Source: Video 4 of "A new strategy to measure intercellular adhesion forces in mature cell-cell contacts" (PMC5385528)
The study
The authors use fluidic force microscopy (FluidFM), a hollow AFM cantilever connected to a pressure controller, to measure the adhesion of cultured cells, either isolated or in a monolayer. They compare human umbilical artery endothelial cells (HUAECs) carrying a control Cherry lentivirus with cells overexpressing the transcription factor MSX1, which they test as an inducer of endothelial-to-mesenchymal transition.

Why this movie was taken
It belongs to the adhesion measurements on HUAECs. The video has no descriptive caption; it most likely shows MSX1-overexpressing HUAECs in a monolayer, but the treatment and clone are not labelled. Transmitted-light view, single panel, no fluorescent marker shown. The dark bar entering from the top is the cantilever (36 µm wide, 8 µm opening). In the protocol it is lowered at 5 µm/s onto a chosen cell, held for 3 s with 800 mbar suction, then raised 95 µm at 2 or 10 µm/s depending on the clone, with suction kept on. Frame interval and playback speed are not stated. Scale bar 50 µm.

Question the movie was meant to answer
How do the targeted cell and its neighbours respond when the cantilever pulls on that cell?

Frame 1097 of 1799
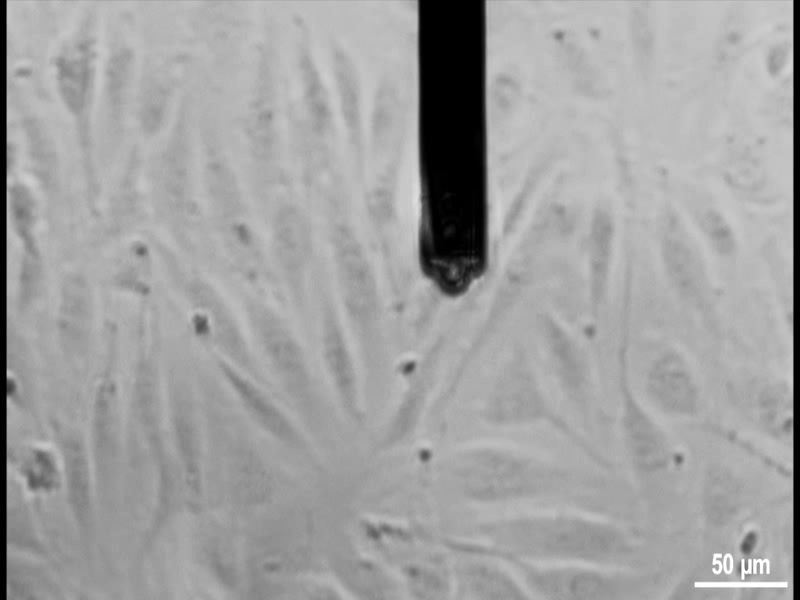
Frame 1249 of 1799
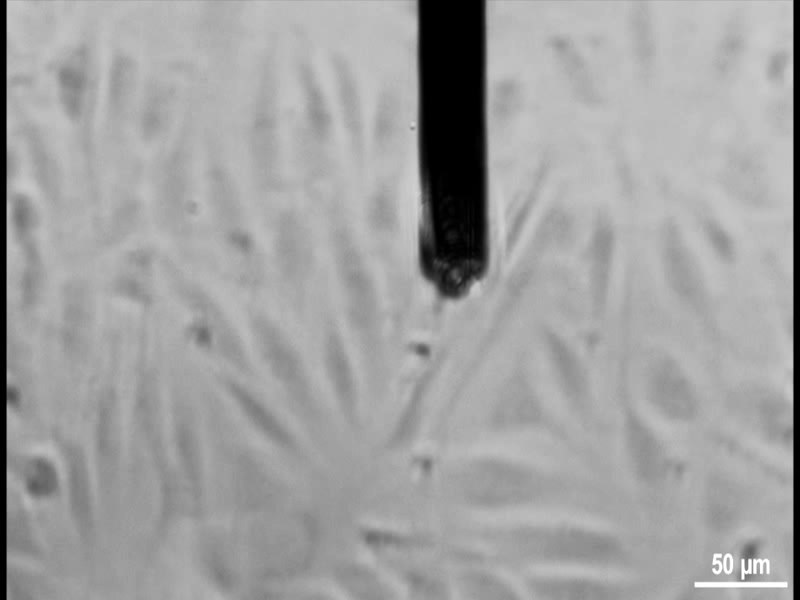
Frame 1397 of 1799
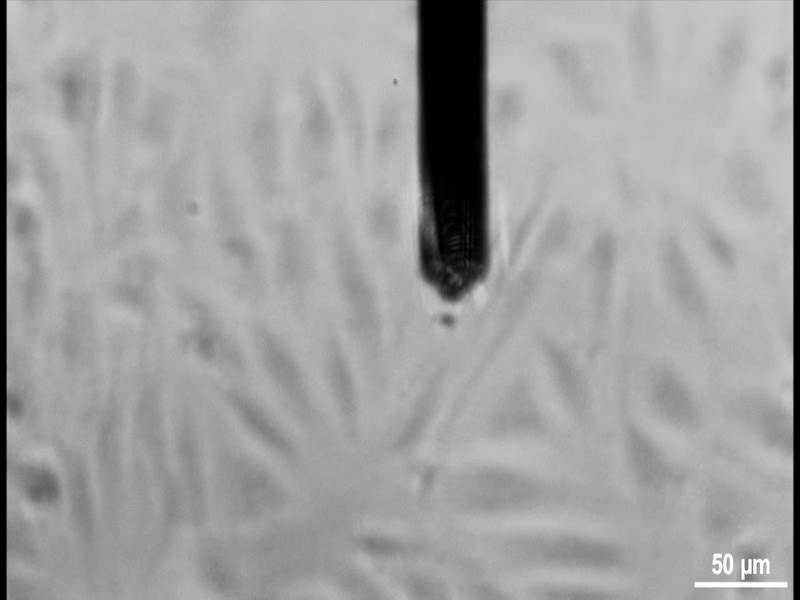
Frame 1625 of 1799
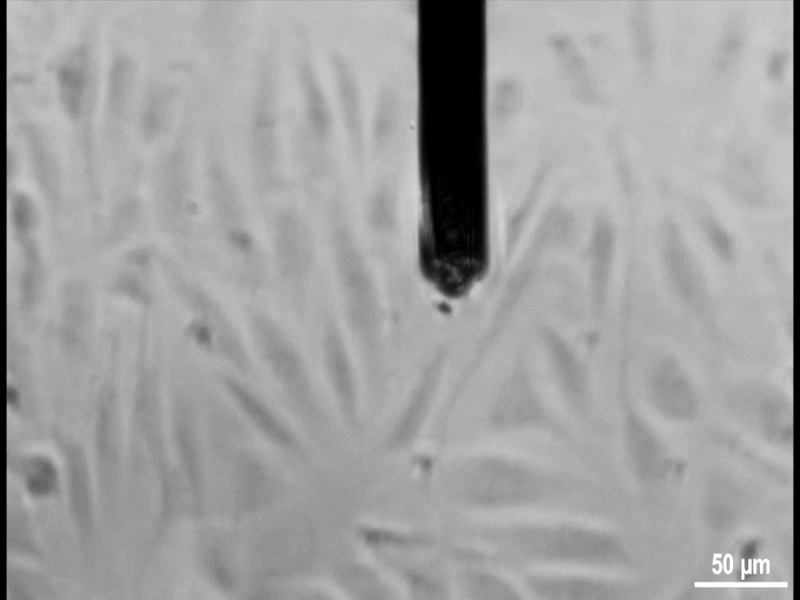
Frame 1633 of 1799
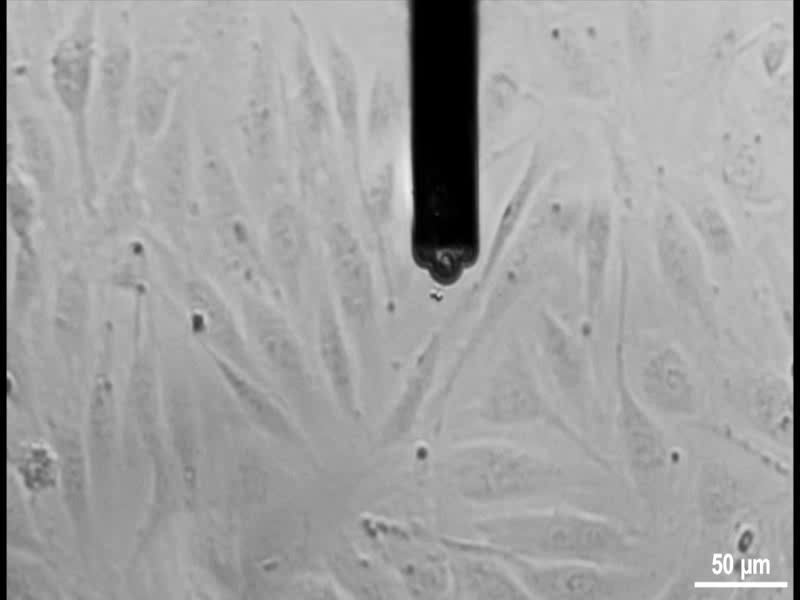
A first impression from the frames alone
Probable second release: the target's trailing process lets go in one step, separate from the earlier neighbour recoil. Seen: the cluster creeps toward the tip from about 1181 to 1283, with a short strand running from the tip toward it. Between 1283 and 1335 it covers roughly 13 µm, mostly sideways, about twice its step in the preceding or following similar interval. The strand is visible at 1283 and gone by 1335, and the creep afterwards is slow. The notes describe steady gathering. Inference: an adhesion holding the process beyond the cluster broke, so the cell may have released in stages: lateral edge near 1105, then distal process here. Established: focal adhesions in elongated cells concentrate toward the ends of processes, so a distal anchor could outlast the body.

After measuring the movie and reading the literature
Pulled cell lets go in several late jumps
As a suction probe lifts one endothelial cell out of its layer, a dark grain travelling with the cell's trailing edge jumps toward the probe twice, about three quarters of a second apart if the playback speed is as inferred, which suggests, but does not prove, that its last attachments gave way one after another.

What could not be tested comes first. No force curve or adhesion label exists for this cell, so the movie shows a grain jumping; that an attachment broke is inferred.

The suggestion was that the target cell's trailing process lets go in one step between frames 1283 and 1335. The abrupt motion is real, but in this one cell it is two large steps. I followed the dark cluster at the trailing edge together with a particle on the substrate. The cluster moves 12.2 µm in the window, against 6.9 and 4.7 µm in the intervals before and after. About 5 µm comes at 1279-1288, mainly along the probe axis, and about 6 µm at 1324-1336, mainly sideways, with creep between. A step test run over the whole retraction finds these as the largest steps and finds none in the control particle. It also finds smaller ones, two of which point away from the probe, so small steps should not be read as releases. The strand merges with a changed tip outline at the second step; a break is not seen.

The best explanation, at about 70%, is that the last attachments failed in sequence and each freed process recoiled. Sudden suction of cell body, or debris shifting over the cell, remain possible. Neighbours gave little support: about two standard deviations at the first step and nothing at the second. Focal adhesion and cell-cell junction therefore cannot be told apart.

Abrupt late changes under the tip occur in two of three other movies, one cell each. The control cell of Video 3 shows two, including a visible strand snap. Video 1 shows one strong burst. The fibroblast movie, Video 2, shows none, but focus change makes that a weak negative. Since control cells do it too, nothing here is tied to MSX1.

If substrate drift marks a 95 µm retraction from about 960 to 1532, the steps fall near 53 and 61 µm. The paper's mean last detachment for these cells is about 57-60 µm. That is compatible with final detachment at the second step, but not a test of it.

The biology is already in the source paper. It reports multiple detachment events in control and MSX1 force curves, reads them as progressive release of substrate and cell-cell adhesions, and cites this movie. Its Fig. S2 gives only maximum forces. Later FluidFM work targets the nucleus to avoid sequential ruptures. What remains new is the image-level view of two late jumps in one cell.

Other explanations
1. Sudden suction or slip of cell body at the aperture drags the process, with no adhesion failing (about 15%). For: tip outline changes at step 2. Against: little tip change at step 1. Needs pressure or force data; not excluded.
2. The cluster is debris or a granule sliding over or peeling from the cell (about 12%). For: refractile multi-lobed clump at a neighbour's edge; small steps away from the tip. Against: it stays just below the tip after the lift.
3. Frame drop, drift, focus or tracker error (about 3% for the two large steps; likelier for the small ones at 1237 and 1255). Against for the large ones: control has no steps by the same rule; visible by eye.
4. Within the best explanation, junction versus substrate adhesion cannot be separated. A faint spot about 12 px left of the cluster's start, seen after but not before the lift, could be anchor residue or an object formerly hidden by the cell; its direction does not match either step.

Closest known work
Nearest: PMC5385528 (source; opened): the same phenomenon as multiple rupture events in force curves, with the same interpretation and citing this movie. Left as new: only the image-level position and size of two late jumps in one cell. PMC9095720 (opened, passages): FluidFM of HeLa cells; nucleus targeted 'to eliminate sequential ruptures', so sequential rupture is a recognised feature; no image tracking in passages read. PMC6952389 (opened, passages): FluidFM of single spread cells, force-distance curves; no process release in passages read. PMC12996985 (opened; no match for rupture terms): cells adhering to a monolayer. PMC10881163 (abstract opening only, not opened): abrupt trailing-edge retractions in migrating fibroblasts; not probe-driven.

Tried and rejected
Whole-cluster centroid tracking gave late jumps at about 1515-1530: tracker merging with the dark tip; frames 1501-1546 show only slow approach. The core tracker loses the cluster in the same way after about 1535. Cantilever shift, edges and principal components as a force proxy: slow stage-linked changes, not usable as force. Neighbour recoil: about 2 robust SD at step 1, null at step 2. The patch to the right of the strand ('parallel ribbon right') shifted 2.5 SD in x at 1282 but also 1.9 SD at 1237, so it is noise or contamination. Residual spot as anchor: direction does not match. First SV2 comparison used a misplaced region; redone under the tip, 0 events but low power. SV3 stage distances: breakpoint fit poorly determined, none quoted. Small steps at 1237 (x) and 1255 (y) point away from the tip and are not claimed as releases.

